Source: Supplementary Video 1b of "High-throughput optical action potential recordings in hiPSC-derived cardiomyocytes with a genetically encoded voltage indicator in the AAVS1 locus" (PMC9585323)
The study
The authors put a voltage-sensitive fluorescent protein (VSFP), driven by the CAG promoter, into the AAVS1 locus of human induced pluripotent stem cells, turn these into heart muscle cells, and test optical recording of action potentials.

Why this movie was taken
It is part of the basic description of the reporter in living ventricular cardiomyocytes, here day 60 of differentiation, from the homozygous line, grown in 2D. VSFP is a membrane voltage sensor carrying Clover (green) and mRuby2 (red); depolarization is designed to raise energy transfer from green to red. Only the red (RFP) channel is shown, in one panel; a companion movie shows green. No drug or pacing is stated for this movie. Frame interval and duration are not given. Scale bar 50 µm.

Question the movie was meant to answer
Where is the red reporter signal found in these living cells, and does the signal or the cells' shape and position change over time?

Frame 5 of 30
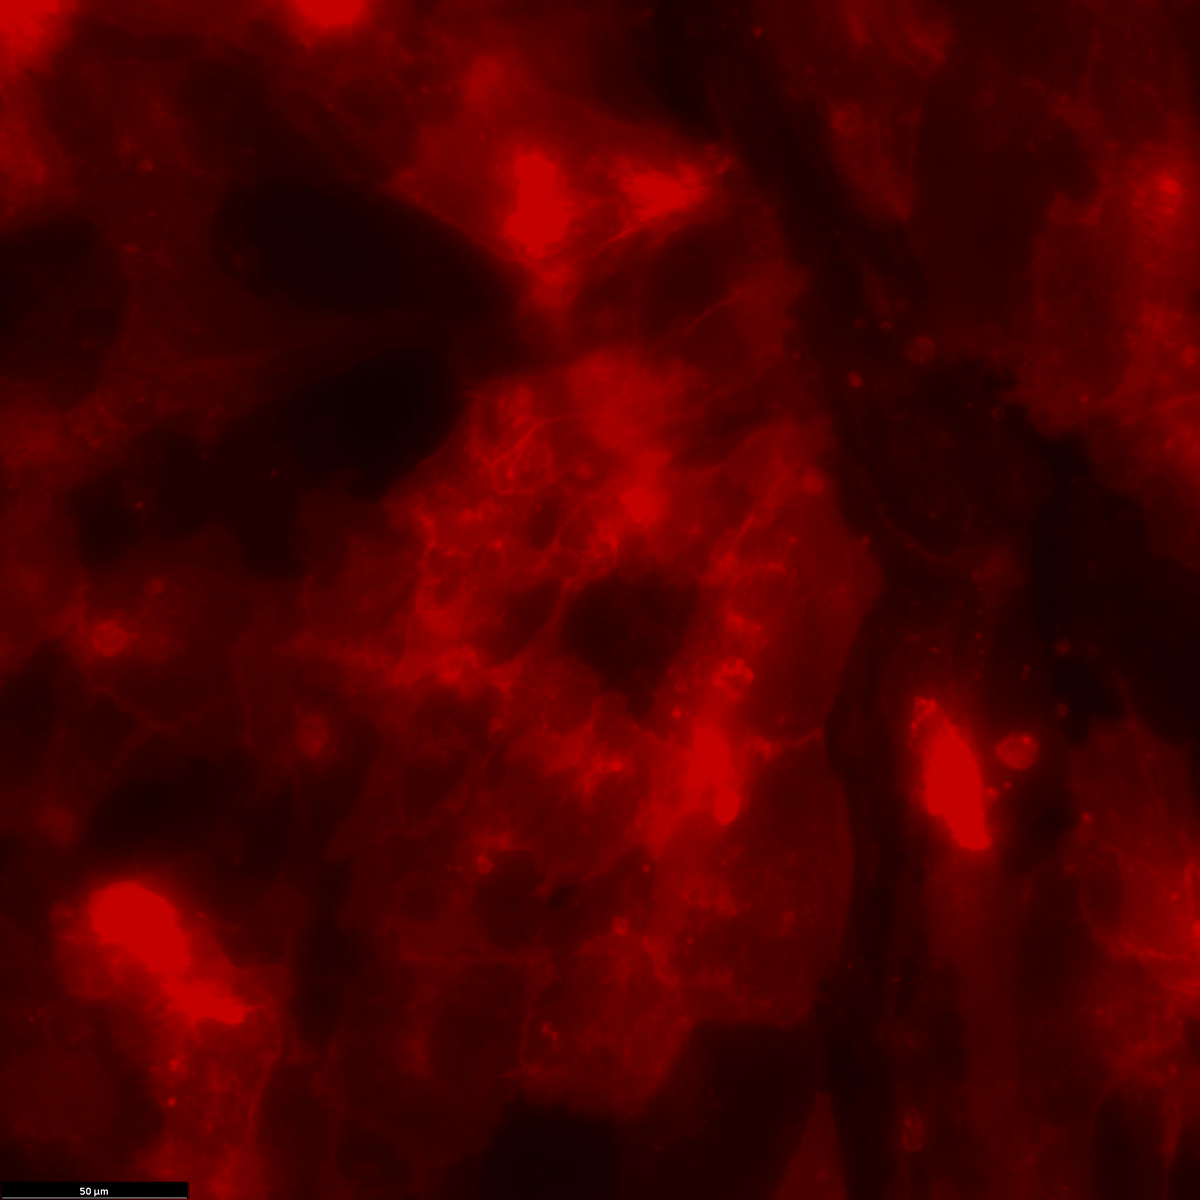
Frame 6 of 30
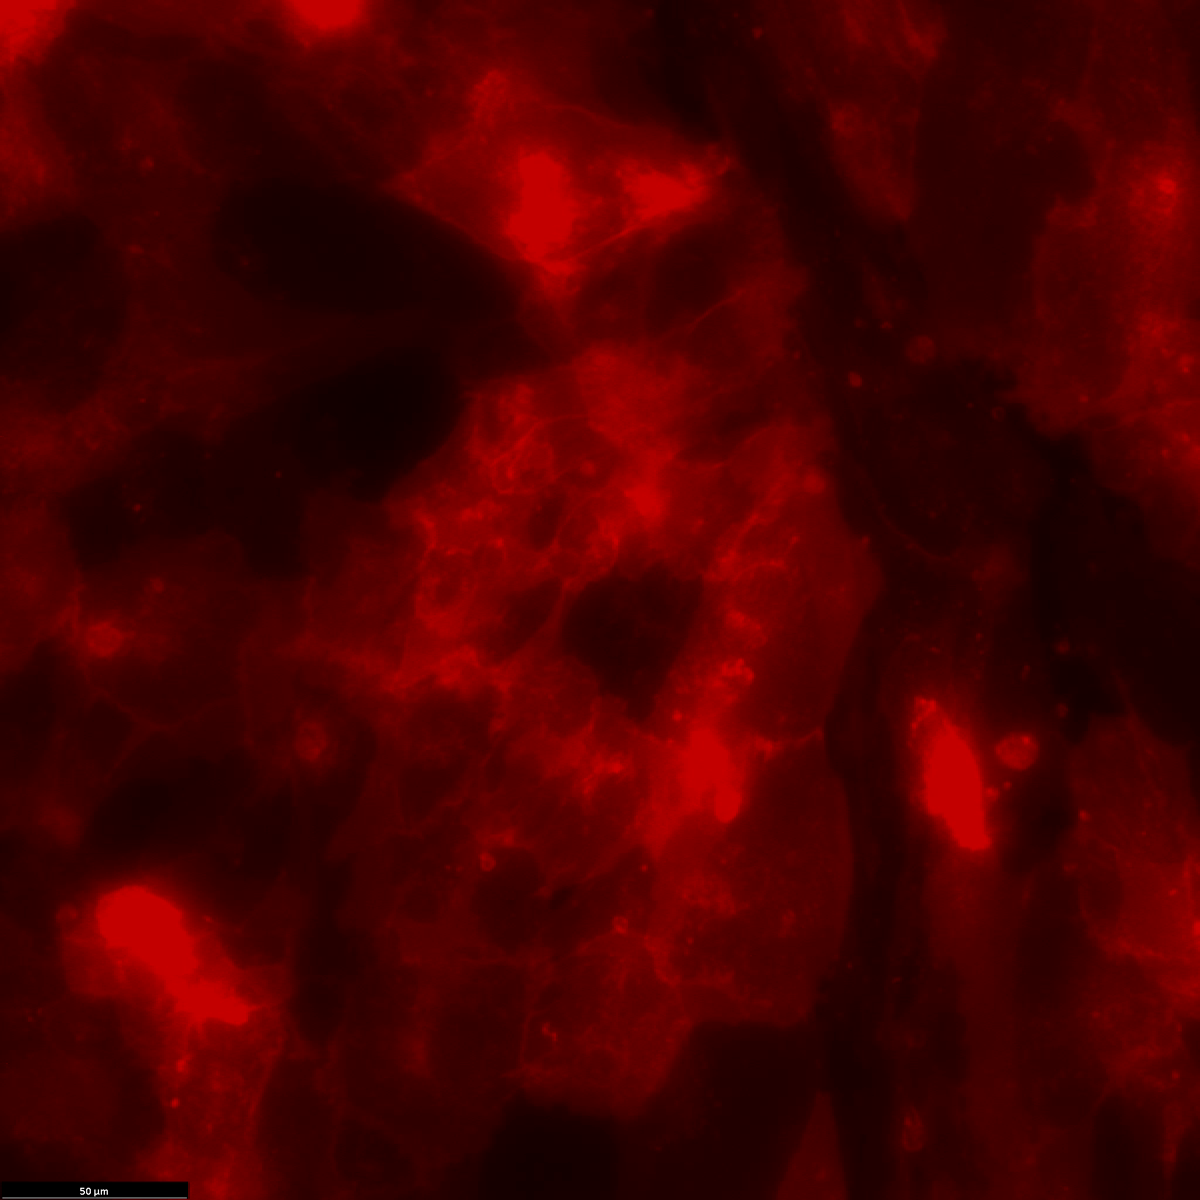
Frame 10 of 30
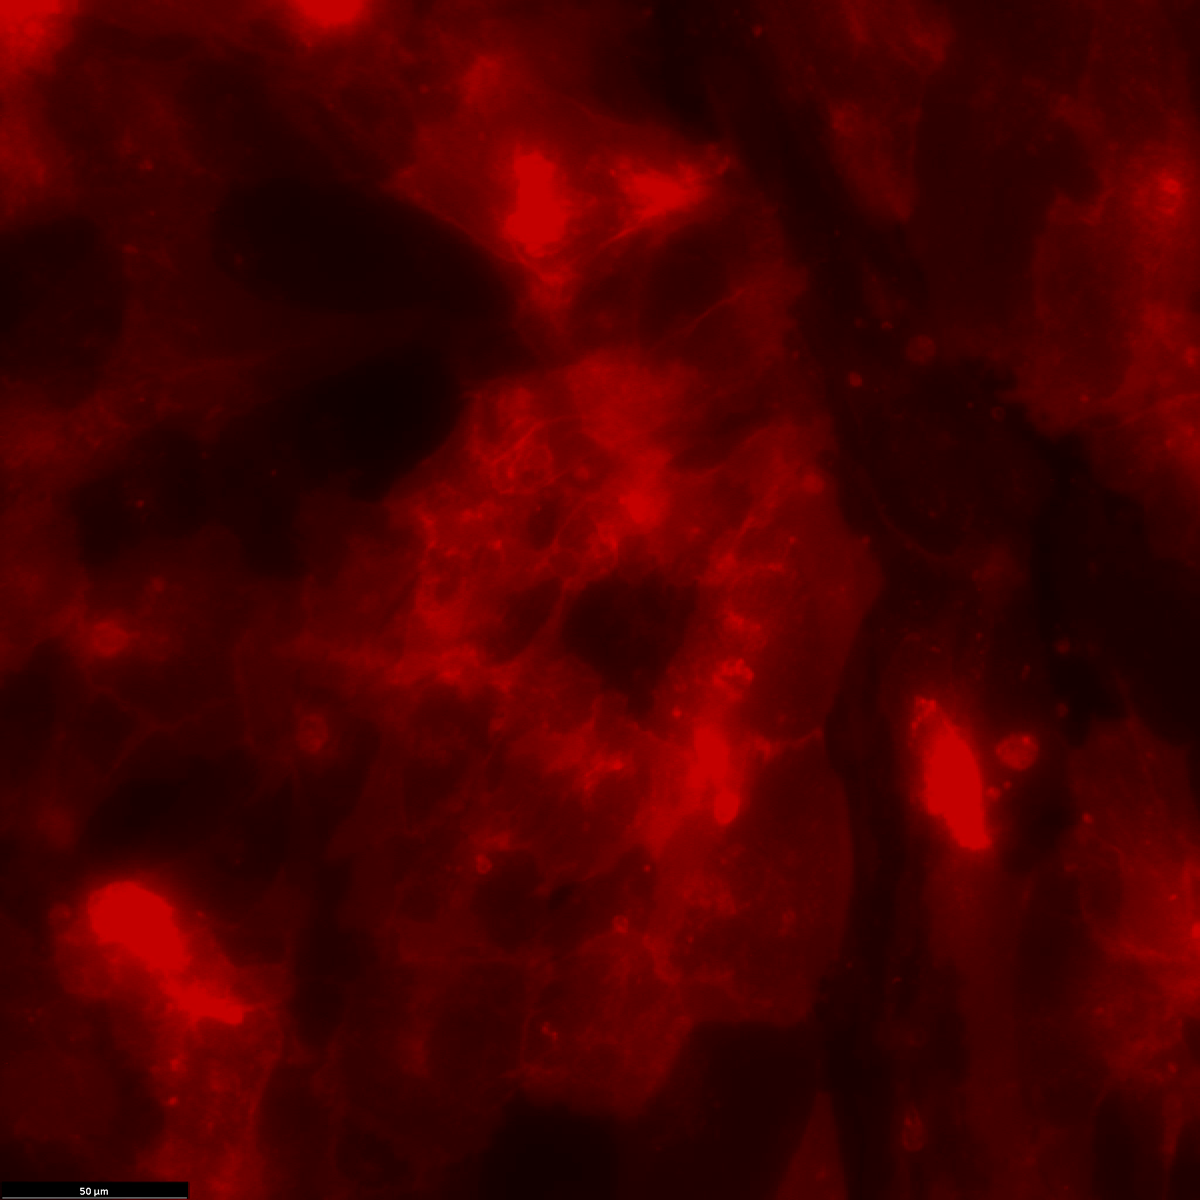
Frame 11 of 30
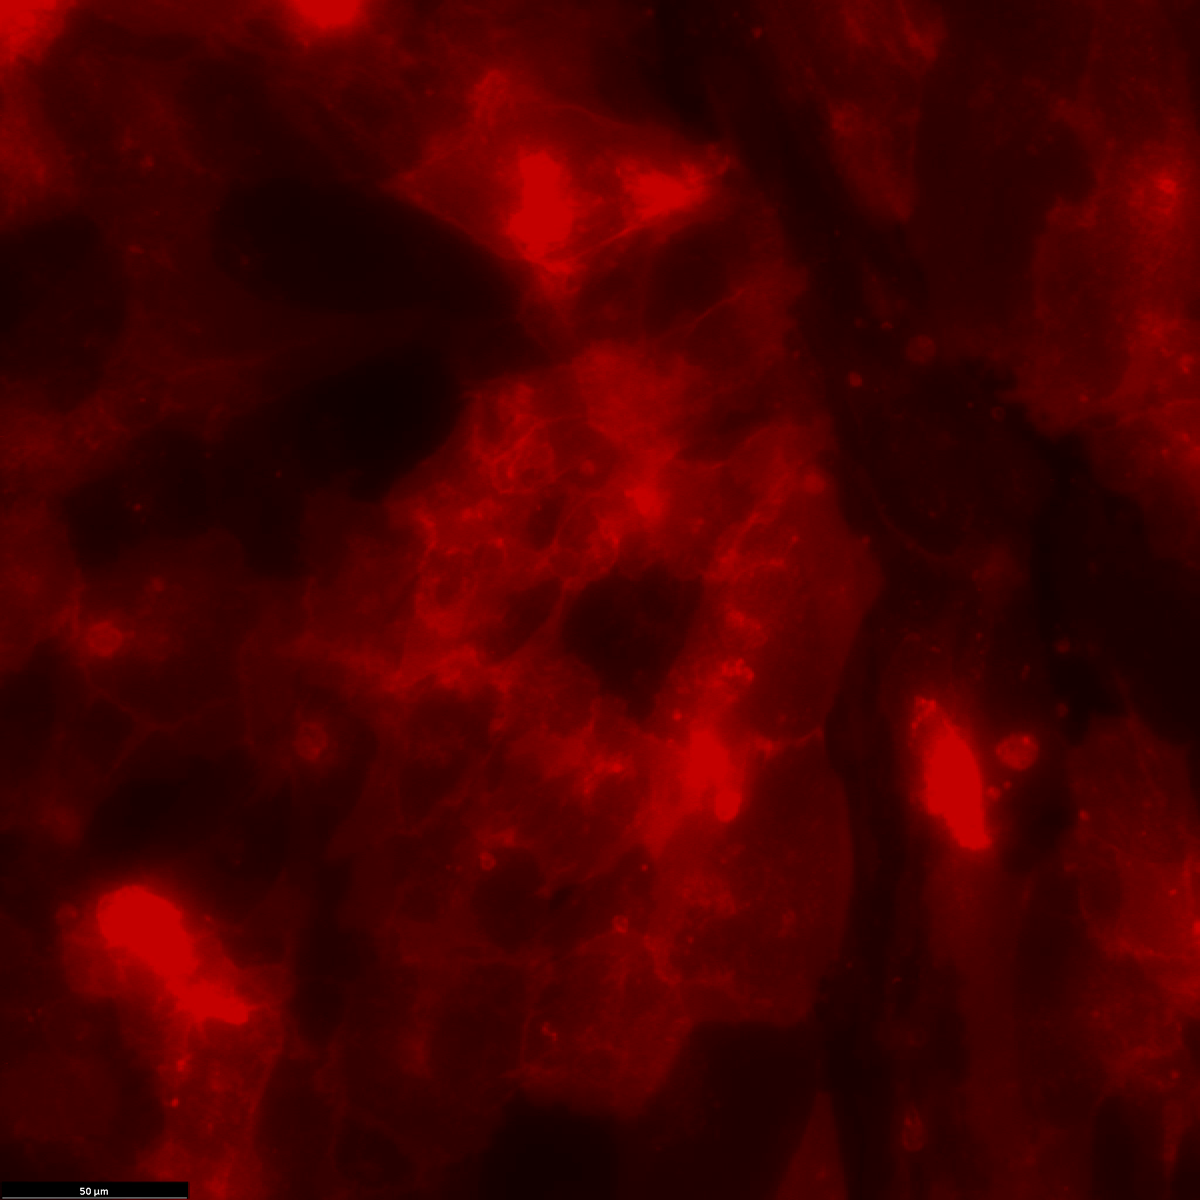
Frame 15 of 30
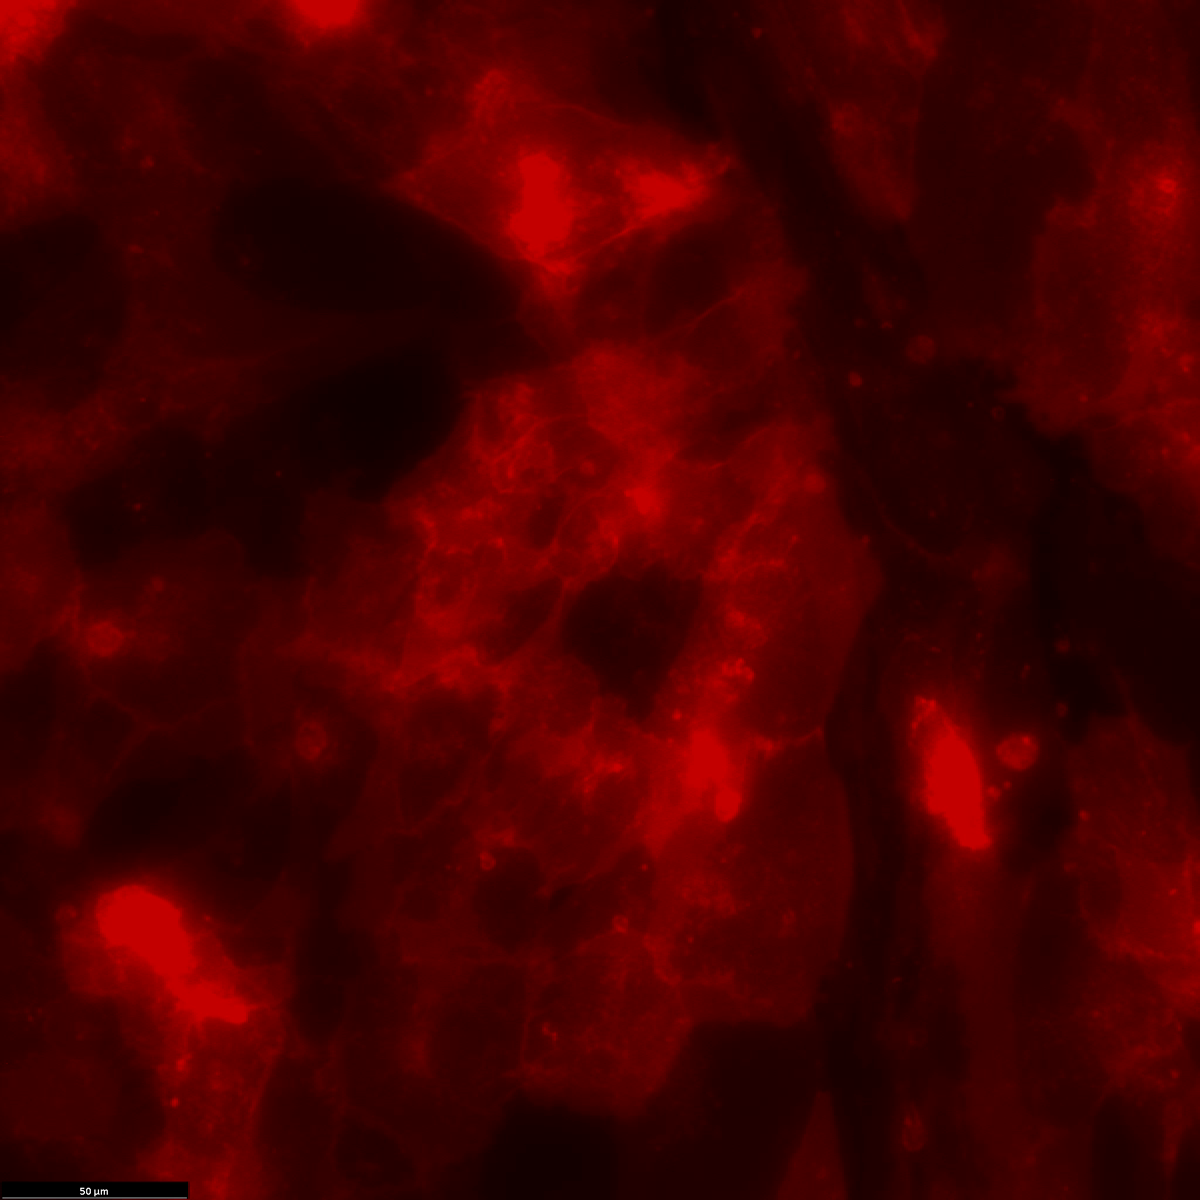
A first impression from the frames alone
Beats slip through the frame rate like a strobe: every fifth frame steps forward through the contraction cycle. The displacements in the notes sort into groups five frames apart. In frames 2, 7 and 12 the very bright cell lies 2.5, then 1.2, then 0.4 µm outward with the ring at rest, which reads as successive samples of one relaxation. Frames 18, 23 and 28 go from rest to early pull to full pull. Frames 20 and 25 go from full pull to the late shape. Frames 4, 9, 14, 19, 24 and 29 are at or near rest. Inference: the culture beats nearly a whole number of times per five frames. If ring-first is early shortening, about three beats per five frames is the simplest fit. If the order is reversed, about two fits. Whole extra beats per frame cannot be excluded. So the two- and three-frame spacing need not be the beat spacing, and many beats may be unseen. The movie may hold a slow-motion contraction cycle despite sparse sampling.

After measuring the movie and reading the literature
Slow colour-by-colour filming strobes a beating heart-cell sheet
The red movie samples a beating sheet of heart cells too slowly, so in its first half every fifth frame creeps through the beat like a strobe, but the pattern breaks midway and some of the in-between positions look like smeared exposures rather than true steps of motion.

The sheet in this red movie beats, and the camera is too slow to follow it. The field pulls together in 10 of 29 image frames and is still in the rest. The movement has two shapes, so a frame can be placed on one side of the beat or the other.

The reader's claim of one slow-motion cycle through the movie fails. A single period for all frames is no better than chance in red or green (p=0.30 each). Frame 12 is nearly relaxed and 17 is at full pull; frames 10, 15, 20 go peak, rest, peak. Modest jitter could also defeat the fold, so a sharp break is not proven.

The first half is real. Frames 2, 7 and 12 descend one relaxation. Frames 1-14 fold at 0.387, or equally 0.613, cycles per frame, with 0 of 300 shuffles as good; allowing for my choice of split, p is about 0.01. Green has the same frequency there, though its split-corrected test is not significant. The two heart-patch movies, folding cleanly at another frequency, show the method works. The quoted micrometre sizes were not reproduced.

One part needs correction. Low-amplitude frames on the shortening side look like rest and contraction superimposed (4 of 4), while low-amplitude relaxing frames are true displacements (7 of 7). At larger amplitude the test favours the blend throughout and cannot decide. I infer that exposure is long compared with shortening. Frames 23 and 28 then show how much of an exposure followed the pull, not how far the pull had gone.

The companion movie adds something. Taking green half a frame before red, the first 24 samples fold better than in 9 of 9 other alignments, and 6 of 7 adjacent displaced pairs run shortening then release. I infer that the two movies alternate within one recording, and that the sheet beats about three times in five frames, with most beats caught. Against this, the channels' slow drifts differ, and the paper recorded its action potentials in both colours at once. Extra whole beats between frames cannot be excluded without timestamps.

Around frames 14-18 two intervals shorten from about three half-frames or more to about two. Early beats or camera pauses would both do this; the cause is untested. Beat-rate variability is already known in such cells.

In the parts read, the paper uses the movie only to show where the reporter sits. Aliasing of beating hearts and period-folding are established. What remains is a caution for anyone counting beats in these files.

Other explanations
1. One constant period through the movie (the reader's reading). For: frames 1-14. Against: whole-movie p=0.30 in both channels and opposite next states from frames 16 and 23. 4%.
2. Chance grouping. For: no significant lag over the whole movie; split-corrected green p=0.19. Against: frames 1-14 beaten by 0 of 300 shuffles in red, split-corrected p=0.0125; joint residual 0.15 vs lowest of 25 shuffles 0.40. 4%.
3. Cause of the disturbance at frames 14-18: early beats (55%) or uneven frame spacing such as camera pauses (45%). Both shorten apparent intervals; untested.
4. Gradual drift of rate or 5% jitter with no discrete break. For: synthetic jitter of that size defeats the fold. Against: two short intervals close together. 25%.
5. Green and red separate recordings. For: different drifts. Against: offset match, 9 of 9 other alignments worse, 6 of 7 pairs in order. 20%.
6. Smeared exposure or software frame blending makes the intermediate positions. For: 4 of 4 low-amplitude rising frames and the ambiguous mid-fall ones. Against: 7 of 7 low-amplitude falling frames; and frames 23 and 28 have both displayed neighbours at rest, so neighbour blending cannot supply the contracted part. Partial smearing 85%; as the cause of the whole pattern 5%.
7. Codec hold-over. Explains faint residuals such as 26-27; not field-wide motion. Under 5%.
8. Reversed order, two beats per five frames. Against: pair order and fast-rise smear. 10%.

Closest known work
PMC7720908 (passages opened), nearest: strobed imaging of a beating zebrafish heart is subject to aliasing and the observed motions may not be the actual sequence. Same principle; different sample, and it is a remedy using coloured illumination.
PMC4776137 (passages opened): period found by back-projecting samples under period hypotheses. Same logic as the fold; fast zebrafish imaging.
PMC6773847 (passages opened): beat rate variability in hESC- and hiPSC-derived cardiomyocytes on electrode arrays. Covers irregular beating in kind; different method.
PMC12642980 (listing only, not opened): cardiomyocyte monolayer contraction at 3.7 Hz per well in three colours; close in setting.
Six searches listed nothing on this movie. Left as new: only the application to this pair of files, i.e. that they are undersampled and probably alternate.

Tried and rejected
Single fold of the whole movie, red and green: p=0.30 each. Split model for green: p=0.19. Red 15-29 alone p=0.17, red 16-29 p=0.05, green 16-30 p=0.23-0.25. Extending the early fold to later frames failed. Joint folds of 15-30, 18-30 and 1-30 were poor: best residual 0.67, 0.49, 0.67; 18-30 was within its shuffle range (5th percentile 0.46). Bleaching as a clock is unusable because of codec steps. First blend test: blend better in 7 of 7, against my draft's wording. Second test: informative only at low amplitude, where rising and falling frames separate 4 of 4 versus 7 of 7; 14 of 14 other frames favour blend. By eye, frames 16 and 28 look softer than their neighbours. Drift comparison did not settle interleaving. Red-first pairing gives 8 of 12 fall-then-rise, so it was rejected. Patch-movie adjacency of green and red beats is consistent with alternation but not proof. First ROI script failed, rerun in a check.

